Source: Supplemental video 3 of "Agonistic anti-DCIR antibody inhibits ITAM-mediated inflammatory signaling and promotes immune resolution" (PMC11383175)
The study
The authors made antibodies against human DCIR, some agonistic and some not, and tested them in inflammation models, including colitis caused by dextran sodium sulfate (DSS) in drinking water, in mice carrying human DCIR.

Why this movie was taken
It is the naïve (no DSS colitis) member of a set; the others show DSS-fed mice given isotype control, an agonistic or a non-agonistic antibody. It is a confocal laser endoscopy (Cellvizio) recording of the distal colon of a living, anaesthetised mouse, presumably human DCIR knock-in (the movie legend does not state the genotype). Green is acriflavine, given into the rectum, which labels the colonic crypts. Red is NE680, a neutrophil elastase probe injected intravenously about 4 h before imaging, used to report neutrophils and their activation. Single panel; scale bar 20 µm. No clock is printed and the frame interval is not stated.

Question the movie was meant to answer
What do the crypts look like, and how much neutrophil elastase signal is there and where, in a colon without DSS colitis?

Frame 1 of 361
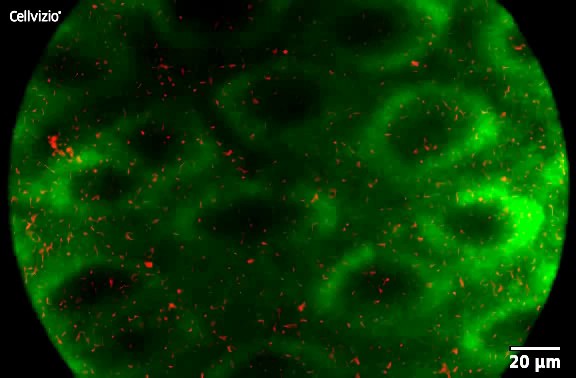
The distal colon lining is a single sheet of epithelium folded into crypts, where stem cells at the base supply absorptive and mucus-secreting cells that move up to the surface, keeping gut bacteria away from the vascularised lamina propria. Acriflavine, a nucleic acid-binding dye, has stained the epithelium from the lumen. The crypts appear here as about a dozen rounded or oval collars around dark openings, the best outlined roughly 45–50 µm across, separated by fainter tissue. This regular, closely spaced architecture fits an intact mucosa, with no obvious crypt loss or ulcer. One collar is much brighter on one side, more likely uneven dye access or probe contact than injury.

NE680 becomes fluorescent when neutrophil elastase cleaves it (PMC3175392), so it reports protease activity rather than neutrophils as such. Healthy colon normally holds few neutrophils, whereas DSS damages the barrier and recruits them; this mouse sets the baseline for asking whether DCIR agonism restrains that response. Its signal is mostly specks of 1–3 µm, smaller than a neutrophil. They lie on collars, intervening tissue and dark openings, but are about three times denser on the brightest epithelium, so background and acriflavine bleed-through could both contribute. One compact cluster beside a crypt approaches cell size and sits in weak acriflavine, so it could be an elastase-active neutrophil, but a single frame cannot establish that.

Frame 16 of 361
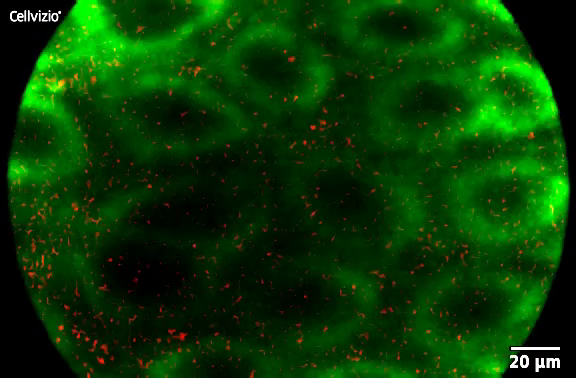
The mucosa slides beneath the probe as one sheet, by about 115 µm or a little over two crypt widths, so this interval samples more colon rather than showing remodelling. Neighbouring crypts travel together and keep their spacing, which rules out cell migration as the cause. The slide comes in surges about seven frames apart, with speed swinging between roughly 2 and 15 µm per frame, which suggests a rhythmic body movement such as breathing on top of a drift of the probe or colon wall. The newly exposed crypts also have continuous collars around open lumens, extending the picture of intact epithelium. The strongly stained collar keeps its bright side until it leaves, so it probably reflects locally greater dye uptake more than probe contact.

NE680 separates into two behaviours. The single specks do not follow the tissue, and part of their pattern stays put relative to the probe, which supports background. The compact cluster noted beside a crypt does travel with that crypt for seven frames before both leave the field. It lies in weak acriflavine, so bleed-through explains it poorly, and it fits elastase activity held in the lamina propria, perhaps one sparse resident neutrophil. It does not visibly crawl relative to the crypt, and no lumen gathers signal.

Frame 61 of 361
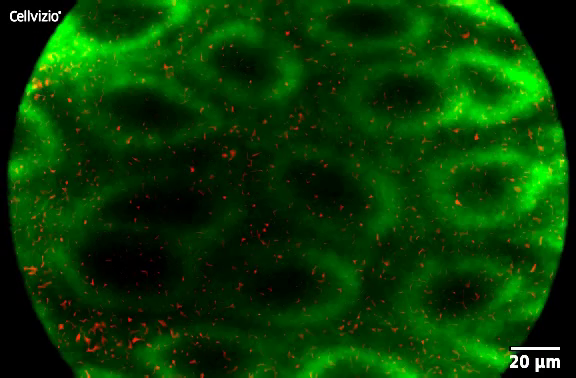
The mucosa makes a slow mechanical round trip while also pulsing. Over the interval the crypts move together by almost 30 µm, slow, reverse and return, ending about 10 µm to one side of their earlier positions. On top of this they are pushed forward and slip back by a few micrometres every seven frames or so, for six to seven cycles. So regular a beat is most likely breathing, though without a clock a slowly sampled heartbeat cannot be excluded; a colon wall contraction or shifting probe could carry the slower excursion. Shapes and spacing hold to within small distortions, and the crypts that slide in and out of view have intact collars too. The brightest acriflavine staining stays on the same crypt walls throughout, further supporting local dye uptake.

The excursion also tests the NE680 signal. One loose group of specks stays in the same interval between crypts, about 30 µm from a neighbouring crypt's centre, through the outward and much of the return movement, although its outline and brightness flicker. That fits one or a few elastase-active cells, probably neutrophils, held in the lamina propria, or enzyme left there; the probe cannot separate these. Most other specks still come and go. No NE680 signal builds up in crypt lumens, so there is no sign of crypt abscesses here.

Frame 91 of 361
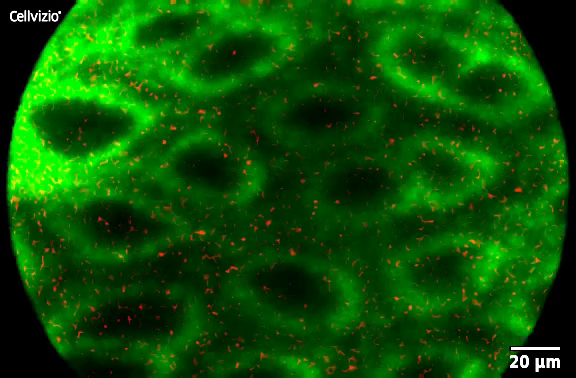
The mucosa rocks by a few micrometres in place for the first half of the interval, then slides in surges of about 6 µm per frame separated by near stops or slight slip-backs. The beat stays close to seven frames, so breathing probably continues to drive the pulses while a slower pull adds net travel. Crypts on one side travel about 49 µm and those on the other about 42 µm, and the pattern fits a rotation of a few degrees rather than crypts changing their arrangement. Bending of the colon wall or a slight turn of the probe could cause this. The newly revealed crypts again have continuous epithelium around open lumens.

Acriflavine staining now varies on individual crypts: a strongly stained collar dims as it moves inward. This corrects my reading of fixed dye uptake, since optical depth or probe contact must also contribute.

The loose NE680 group between crypts lasts through the quiet phase but no longer stands out after the slide, so it may have left the optical section, and the case for a retained neutrophil weakens. Specks crowd the most strongly stained epithelium, where acriflavine bleed-through is a plausible source. No lumen fills with signal.

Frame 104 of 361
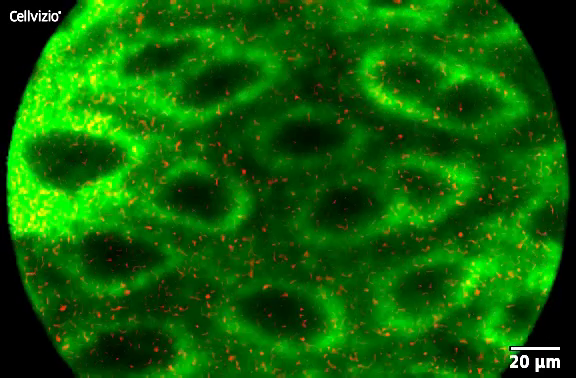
The mucosa moves through two cycles of the same seven-frame rhythm: it advances about 7 µm, slips back about 6 µm, advances about 13 µm, slips back about 6 µm and starts forward again. Most of each push is therefore lost, as expected if breathing moves the colon wall to and fro while little net pull acts. Crypts end only 11–13 µm from their start, with the sheet turning about two degrees and deforming by a few percent. Lumens stay open, and a newly exposed crypt is lined too.

Two pairs of crypts, each with two lumens partly enclosed by a shared epithelial outline, keep their form. They could be neighbours sectioned near their openings or crypts dividing by fission, which takes far longer than this recording probably lasts.

NE680 signal stays scattered, except for one patch that travels with the strongly stained crypt's wall. Because it coincides with intense acriflavine, bleed-through is likelier than elastase activity in the epithelium. Persistence alone therefore cannot identify a neutrophil, and no recruitment is visible.

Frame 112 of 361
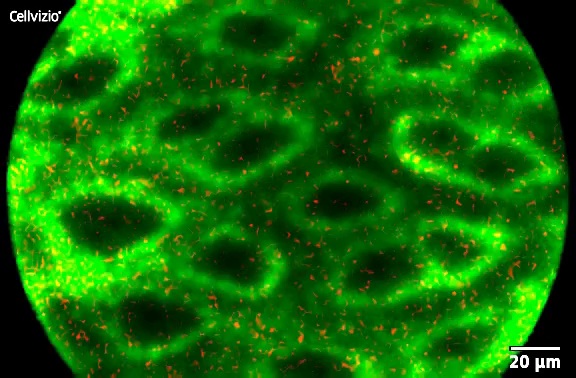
The mucosa again slides beneath the probe as a nearly coherent sheet, by about 29–30 µm with only small stretch or turning. One cycle of the rhythm shows clearly: it advances about 14 µm, slips back about 5 µm, then is pushed about 17 µm in the last two frames, with a steady sideways drift throughout. Breathing probably supplies the pulse, while wall motility or probe drift supplies the net travel. The paired crypts keep their form, and newly exposed crypts have lined, open lumens, extending the sample of intact architecture.

The strongly stained epithelium dims along its inner side as it moves inward, while tissue at the opposite margin brightens, again implicating optical depth or probe contact. The NE680 patch on the strongly stained wall weakens with the acriflavine, strengthening the case for bleed-through.

A loose NE680 group now lies in weakly stained tissue between newly exposed crypts, where bleed-through is less likely. It could mark elastase activity in the lamina propria, but it does not stand out steadily enough to call a neutrophil.

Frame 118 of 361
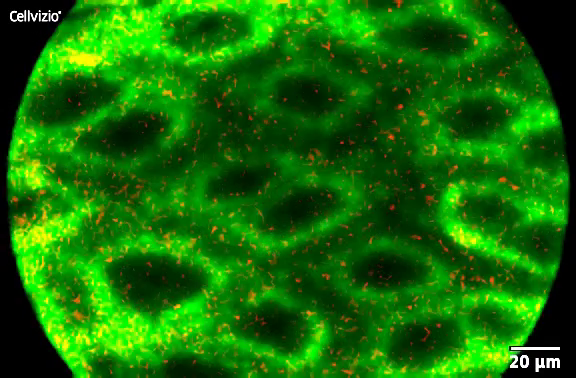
The mucosa keeps gliding as a sheet, again in one pulse of the roughly seven-frame rhythm that probably reflects breathing, while wall motility or probe drift carries it on. Crypts on the strongly stained side move about 30 µm and those opposite about 35 µm, so the sheet turns or stretches slightly. It advances quickly, slows to a few micrometres per frame of mainly sideways drift, then lurches about 11 µm at the end. The crypts keep their outlines, and the newly exposed ones have lined, open lumens, so the intact architecture extends further. One new crypt lies tightly against a neighbour, making closely paired lumens look like a recurrent feature here, though not evidence of fission.

A compact NE680-rich patch, roughly 13 by 6 µm, enters between crypts and travels approximately with them. It could be one or more elastase-active cells, but its intense acriflavine leaves bleed-through likely. Two broader NE680-rich stretches lie on the most strongly stained epithelium at the margin, which adds to that doubt. Of the loose group noted earlier in weakly stained tissue, only a few specks remain near its expected place, weakening the case for a neutrophil there.

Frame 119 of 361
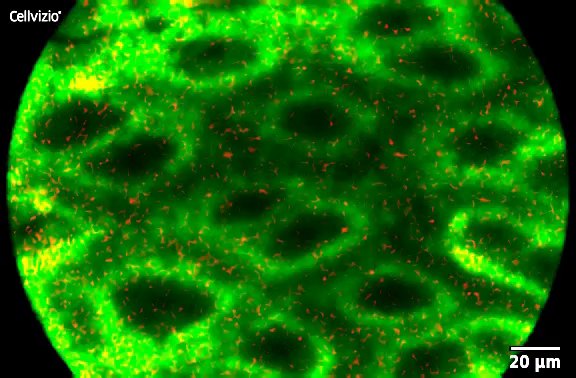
The mucosa continues its lurch, covering another 10–11 µm in one frame, so the last two frames form the fast phase of a pulse after the slower glide. All crypts travel in nearly the same direction and keep their outlines, meaning the sheet is carried whole, probably by the breathing-like rhythm acting on a drifting colon wall. One more crypt with an open lumen comes into view, consistent with intact mucosa.

The compact NE680-rich patch moves about 10 µm with the crypt beside it and keeps its roughly 13 by 6 µm form, while the fine specks around it rearrange. It is therefore fixed to the tissue. Two stretches of equally saturated epithelium at the margin are NE680-rich as well, though less sharply bounded, so bleed-through could account for all three. One or two elastase-active cells remain possible for the compact patch, whose NE680 is the densest of the three. The extra specks in the neighbouring crypt's lumen are no more than flicker, not evidence of neutrophil entry.

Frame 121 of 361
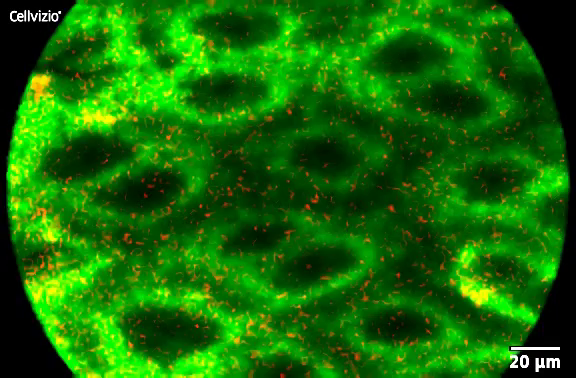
The mucosa's lurch is slowing: crypts advance about 8 µm, then about 7 µm, against 10–12 µm per frame before, as if the pull of wall motility, breathing or the dragging probe is easing. Crypts further back along the movement cover about 15 µm in total and those ahead 10–12 µm, drawing them a few percent closer together. That could be tissue recoil, or line-by-line scanning of a decelerating sheet. A newly exposed crypt has an open, epithelium-lined lumen.

The compact NE680 patch stays beside its crypt over a third and fourth frame, so it is a real tissue feature. A second patch, about 7 by 10 µm, enters at the field margin beside another crypt, with more NE680 relative to acriflavine than the first. Bleed-through explains it less easily, making it the better candidate for an elastase-active cell, probably a neutrophil, though its outline may be cut off. NE680 also thickens on one strongly stained crypt wall, where bleed-through remains plausible. No lumen fills with signal.

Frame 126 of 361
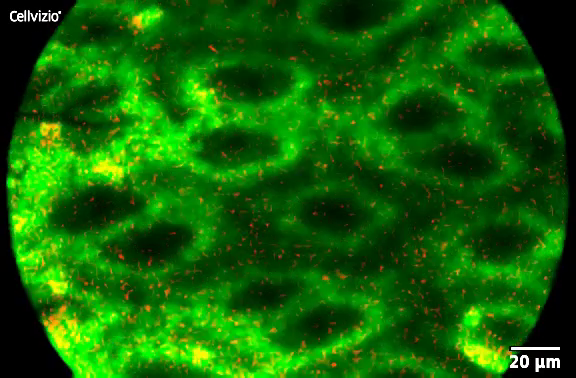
The mucosa pauses, then is pulled forward again: for three frames it rocks back and forth by only about 2 µm, then advances roughly 12 µm and 9 µm in the next two. This is the slack phase and next push of the seven-frame rhythm, which points to breathing more than to irregular stick-slip against the probe. Crypts beside the strongly stained tissue travel about 22 µm and those opposite about 25 µm, so the sheet also turns by a degree or so. Two more crypts appear with lined, open lumens, so the mucosa still looks intact.

The second NE680 patch is now wholly in view and remains about 8–9 µm across, so it was not just the cut edge of something larger. That is about the size of a neutrophil. It moves with the adjoining crypt and shows no clear crawling, fitting one elastase-active cell held in the tissue, though the probe cannot identify it. Another small NE680-rich patch enters beside bright acriflavine, where bleed-through remains possible. Such patches are few, and no lumen visibly fills with signal.

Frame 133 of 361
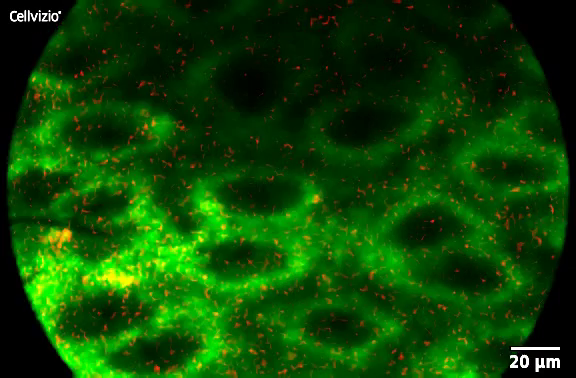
The mucosa is carried about 45 µm farther beneath the probe, again as one sheet. Crypts advance 6–8 µm per frame, slow to about 2–3 µm, then surge about 11 and 8 µm, one more pulse of the breathing-like rhythm on a faster drift. Paired lumens keep their form. The newly exposed rounded crypt has an open lumen but only a faint collar. Because an already visible neighbour dims too, that tissue is probably tilting out of focus or losing probe contact rather than losing epithelium.

NE680 specks thin out sharply where acriflavine fades, from about 60 per 1000 µm² on the brightest epithelium to about 3 in the dimmest tissue. Most speck signal therefore follows staining or optical contact, which fits bleed-through or shared loss of focus better than scattered cells. The smaller NE680 patch seen last time fades as its acriflavine dims, so it is a weak neutrophil candidate. The two larger patches persist, staying 28–30 µm apart during the slide, so neither visibly crawls. The neutrophil-sized one lies in less intense acriflavine, strengthening the case for local elastase activity, though it could be released enzyme. No lumen fills with signal.

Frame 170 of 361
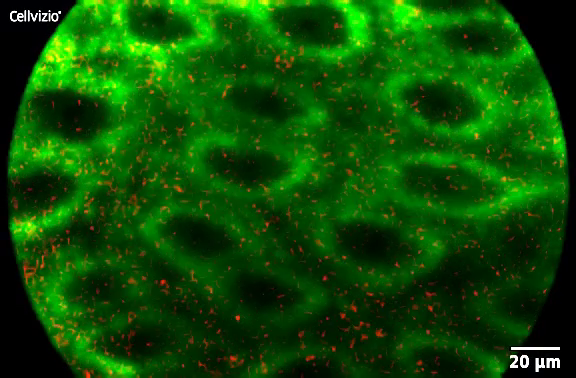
The mucosa is carried about 130 µm farther as a sheet in five to six pulses, each reaching 6–8 µm per frame and then stopping or slipping back by 1–4 µm. The pulses keep their seven-frame spacing, so breathing probably sets the beat while wall motility or probe drift supplies an average of about 3.5 µm per frame. Crypts that were faint as they entered regain clear collars as they move inward, and the rounded crypt's wall strengthens too. This supports my reading that focus or probe contact had dimmed them, not epithelial loss. The many newly exposed crypts have lined, open lumens, so the mucosa still looks intact.

Both larger NE680 patches leave with their neighbouring crypts, so their disappearance says nothing about neutrophil departure. The neutrophil-sized one frays before leaving, which weakens its case as a compact cell. A loose NE680 group recurs in weakly stained tissue beside the rounded crypt, where bleed-through is unlikely; it may reflect elastase activity in the lamina propria, but its changing specks could be background. No comparably dense patch replaces those lost, and no lumen fills with signal.

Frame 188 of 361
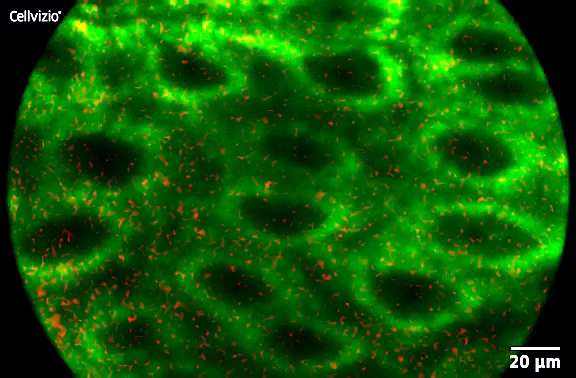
The mucosa now advances with a back-and-forth motion: after a small slip back, crypts move forward about 14 µm, slip back 4–5 µm, advance about 9 µm, slip back 4–5 µm and advance roughly 8 µm again, ending about 24 µm from where they started. The same seven-frame beat continues, and the slip-backs show clearly because the net drift is slow, which favours breathing acting on the colon wall over stick-slip. The sheet deforms by only a few percent, and crypts keep their outlines and open lumens. At the entering side, another two-lumen pair comes fully into view, separated by a shared band of stained epithelium.

A loose NE680 patch near the field margin travels inward with the tissue, staying about 28–29 µm from the same crypt's centre. It lies where acriflavine is moderate, so bleed-through is a weaker explanation and local elastase activity in the lamina propria is possible. Its ragged, changing outline, roughly 6 by 13 µm, does not establish a neutrophil. Specks appearing in a nearby crypt's lumen are probably flicker, not neutrophil entry.

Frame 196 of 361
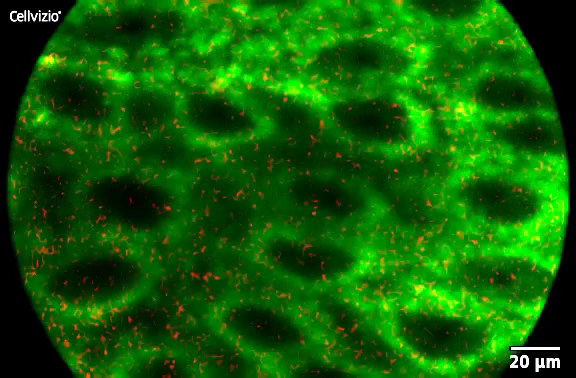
The mucosa is carried about 21 µm farther as one sheet. It creeps forward by about 4 µm, slips back about 3 µm, then advances nearly 6 µm per frame for two frames and about 3 µm per frame after that. This is one further cycle of the seven-frame rhythm, so breathing still explains the pulse better than irregular stick-slip, with slow drift beneath it.

Epithelium between the two crypts farthest along on the strongly stained side brightens sharply, while the elongated crypt's collar beside it becomes less distinct. Such quick changes fit tissue tilting through the optical section or altered probe contact, not cellular remodelling. Newly exposed crypts have open lumens within mottled staining, possibly surface epithelium cut obliquely.

The ragged NE680 patch stays dense for most of the interval, then dims by about a third or more and breaks up near the margin, so its case as a neutrophil weakens. The specks noted in the nearby crypt lumen have mostly gone, supporting flicker. A compact NE680 patch enters at the opposite margin in the last frames, but it coincides with intense acriflavine, leaving bleed-through likely.

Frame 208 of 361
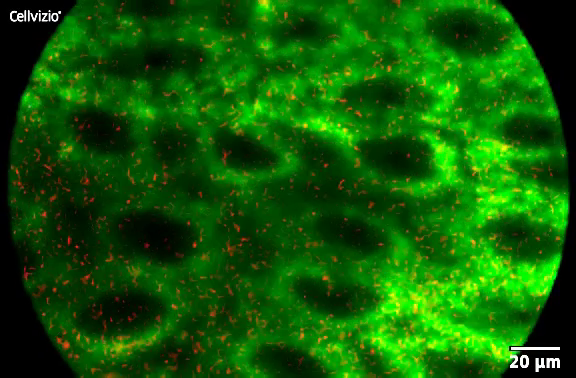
The mucosa first slips back about 5 µm, advances about 13 µm, slips back about 4 µm, then advances 13 µm in the last three frames. Crypts finish about 18 µm farther along and keep their spacing, so the sheet is again carried whole. Both slip-backs and both pushes keep the seven-frame beat, which supports breathing acting on a slowly drifting colon wall. A newly exposed crypt has an open lumen within continuous stained epithelium.

During the final push, acriflavine brightens abruptly in the epithelium beside the elongated crypt and that crypt's lumen becomes less distinct, as expected if the tissue shifts in depth or contact rather than remodels. NE680 overlap there rises too, so bleed-through is likely. Near the entering margin, a small overlapping patch travels with the tissue, then fades with its acriflavine, making it a weak neutrophil candidate. Specks in weakly stained tissue and lumens keep rearranging without building into a persistent cell-sized patch.

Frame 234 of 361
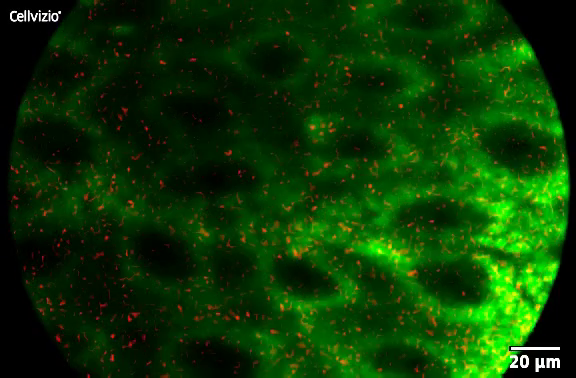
The mucosa is carried about 55 µm farther as one sheet, in three full pulses and the start of a fourth. Each pulse carries it about 8–22 µm over three to five frames, then it slips back 2–4 µm. The slip-backs and the steady seven-frame spacing again favour breathing, with drift of the wall or probe supplying the net travel. Crypts keep their spacing and open lumens, and newly exposed ones also have collars, though faint.

Acriflavine fades across the tissue opposite the strongly stained epithelium, including on crypts whose collars were clear before. Their outlines persist, so tilt or lost probe contact is likelier than epithelial shedding. NE680 specks thin out with it, to about a fifth of their density on the brightest epithelium, so they follow staining or optical contact rather than a fixed population of cells.

A rounded, acriflavine-rich structure about 11 µm across stays beside one crypt throughout. It is probably an epithelial cell or small cell group; its few overlapping NE680 specks vary, so it is a poor neutrophil candidate. A large overlapping NE680 patch in saturated epithelium intensifies, then leaves with the tissue, and bleed-through remains likely. A streak seen in one lumen is gone in the final frame, so no lasting neutrophil entry is visible.

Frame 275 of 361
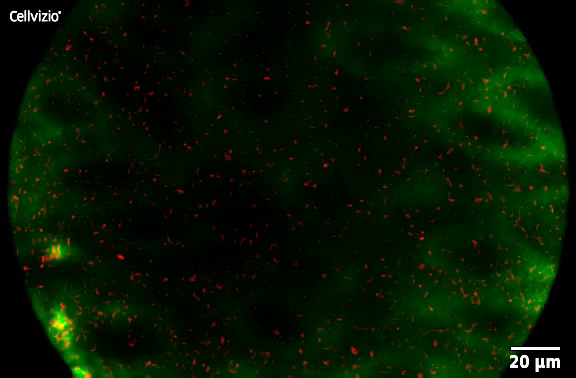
The mucosa is carried another roughly 165 µm beneath the probe, faster in the second half. Pulses continue at about seven frames, up to 14 µm per frame, with slip-backs of 1–3 µm between most of them. Breathing therefore probably still acts on the tissue, while wall motility or probe drift accounts for the net travel.

The strongly stained epithelium leaves with its crypts, and the tissue replacing it carries little acriflavine. Some crypts dim while still in view, so focus or probe contact is partly responsible; mucus, or uneven spread of dye given rectally, could add to it. Faint lumens persist around the dark central area, giving no positive sign of an ulcer, but epithelial integrity cannot be judged there. NE680 specks are several times sparser in this dark tissue than on bright epithelium.

On the strongly stained side, an NE680-rich patch of about 9 by 6 µm sits on a crypt's collar for several frames before fraying; its acriflavine is only moderate, so elastase activity is plausible. Two patches rich in both stains enter on the opposite side and travel about 27–30 µm apart without clear crawling. Their NE680 dims and brightens with their acriflavine, which leaves bleed-through or changing focus as plausible as elastase-active cells.

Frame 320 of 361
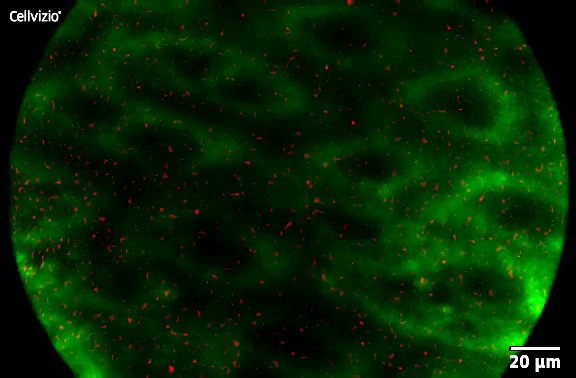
The mucosa shifts from a very fast slide to near standstill. It is first carried about 165 µm as a sheet, in pulses that reach nearly 19 µm in one frame, so most of the crypts in view are replaced. The net pull then ceases and even reverses: the tissue drifts only about 14 µm, mostly backwards, while small pulses of about seven frames carry on. That separation suggests two drivers, breathing for the pulses and wall motility or probe drag for the slide.

During this quiet phase, the same crypts' collars sharpen with little travel, including a two-lumen pair with a shared outline. Better focus or contact explains this more readily than new dye uptake or epithelial change. The crypts now resolved have open lumens, but much of the dark tissue has slid away, so its integrity remains unjudged.

The smaller of the two patches rich in both stains brightens in NE680 and acriflavine together, then both patches leave with their tissue, which says nothing about neutrophil departure. Two acriflavine-rich foci, about 4–6 µm across, persist between adjoining lumens. Their NE680 overlap flickers, so nuclei or cell debris are as plausible as neutrophils. No comparable patch or lumen-filling signal replaces those lost.

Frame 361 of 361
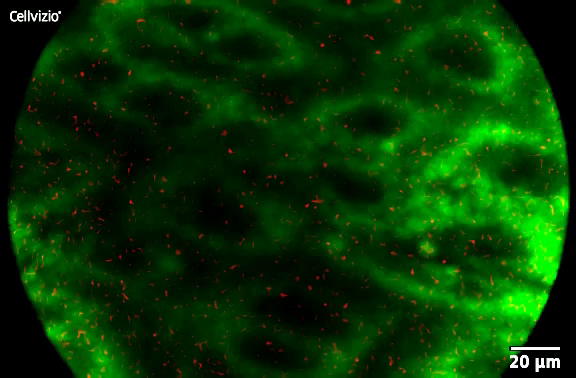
The mucosa now drifts back, opposite to its main travel, then settles: nearly all of the net displacement, 14–18 µm across the field, comes in the first half. Small pulses of about seven frames continue to the end, so breathing probably goes on after the pull of wall motility or probe drag has eased. Acriflavine strengthens on the same crypt walls, mostly during the backward drift and only slightly once the tissue settles, fitting better focus or contact. More lumens resolve in the dim tissue, one with a faint complete collar, so weak staining there need not mean lost epithelium.

The larger acriflavine-rich focus between two lumens becomes a rounded body about 6–7 µm across. It stays roughly 14–16 µm from the smaller focus, so neither visibly crawls. NE680 on it flares around frame 350 and again in the last few frames, falling back between; on average it exceeds equally stained tissue nearby, so an elastase-active cell is possible, though an epithelial cell, shed cell or debris fits too.

The recording closes on open, mostly well-lined crypts, mainly scattered NE680 specks, a few unproven cell-sized candidates, and no visible recruitment or lumen filling, a low baseline for comparison with DSS colitis.

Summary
The distal colon epithelium folds into crypts that renew the barrier between gut bacteria and the lamina propria. Acriflavine outlines the crypts, while NE680 reports neutrophil elastase activity. With no clock, times are frame numbers.

The mucosa moved as a sheet throughout, so most changes were new tissue entering view. Two motions are superimposed. A regular pulse, about every 6.8 frames, runs through the whole recording, some 50 cycles; it is most likely breathing, a known source of motion in abdominal organs (PMC3313950), though an undersampled heartbeat cannot be excluded. A slower drift, from wall motility or the probe, was fastest in frames 1–16 and 275–284, nearly balanced in 16–76, and reversed slightly after 299.

Crypts kept their outlines and open lumens as they travelled. Staining faded and recovered on the same crypts (133–170, 311–361), fitting focus or probe contact rather than epithelial loss. NE680 was mostly fine specks that did not follow the tissue. A few compact patches did: one in frames 1–7, two from about 116–120 until they left by 150, and one in 248–254. No recruitment, crawling or lumen filling was visible.

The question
Partly answered. The crypt answer is fairly clear: closely spaced crypts have mostly continuous epithelial collars, open lumens and no visible ulcer (frames 1, 112, 126, 208), although integrity could not be judged in the poorly stained tissue around frames 258–300.

NE680 appears low. Its specks are several times denser on bright acriflavine than in dim tissue or lumens, and part of their pattern is fixed to the probe, so most are probably background or bleed-through. Cell-sized NE680 areas occur in about a third of sampled frames, mostly on near-saturated acriflavine. In the isotype-treated DSS movie, by contrast, NE680 marks solid bodies about 14 µm across in over nine-tenths of sampled frames, mostly where acriflavine is weak. Nothing here resembles those bodies. Display settings may differ and each condition is one recording, so this remains a qualitative baseline, not a neutrophil count.

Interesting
Paired lumens share an epithelial outline (frames 104, 112, 188, 320). They could be crypts in fission or fusion, or neighbours joined near their openings. I am confident of the pairing, not of its cause. Three-dimensional imaging of cleared colon, or clonal lineage labels, would distinguish these.

The best candidates for resident elastase-active cells are the NE680 patches where acriflavine is weak or moderate (frames 1–7, 120–147, 248–254). They may be neutrophils, enzyme held in tissue, or far-red autofluorescence. I am fairly sure they were tissue-bound, but unsure of identity. A Ly6G label, an elastase inhibitor or knockout, and an acriflavine-only control would test this.

Lumens are elongated about 2:1 along a similar axis from the first frames to the last, across the direction of travel. Because this holds when the tissue is nearly still (31–45, 320–361), scanning during motion is not the main cause, though elongation was slightly greater in 121–133. The wall may be stretched by contraction or probe pressure, or the crypts cut obliquely. Varying probe pressure, relaxing the muscle and rotating the probe would separate these.

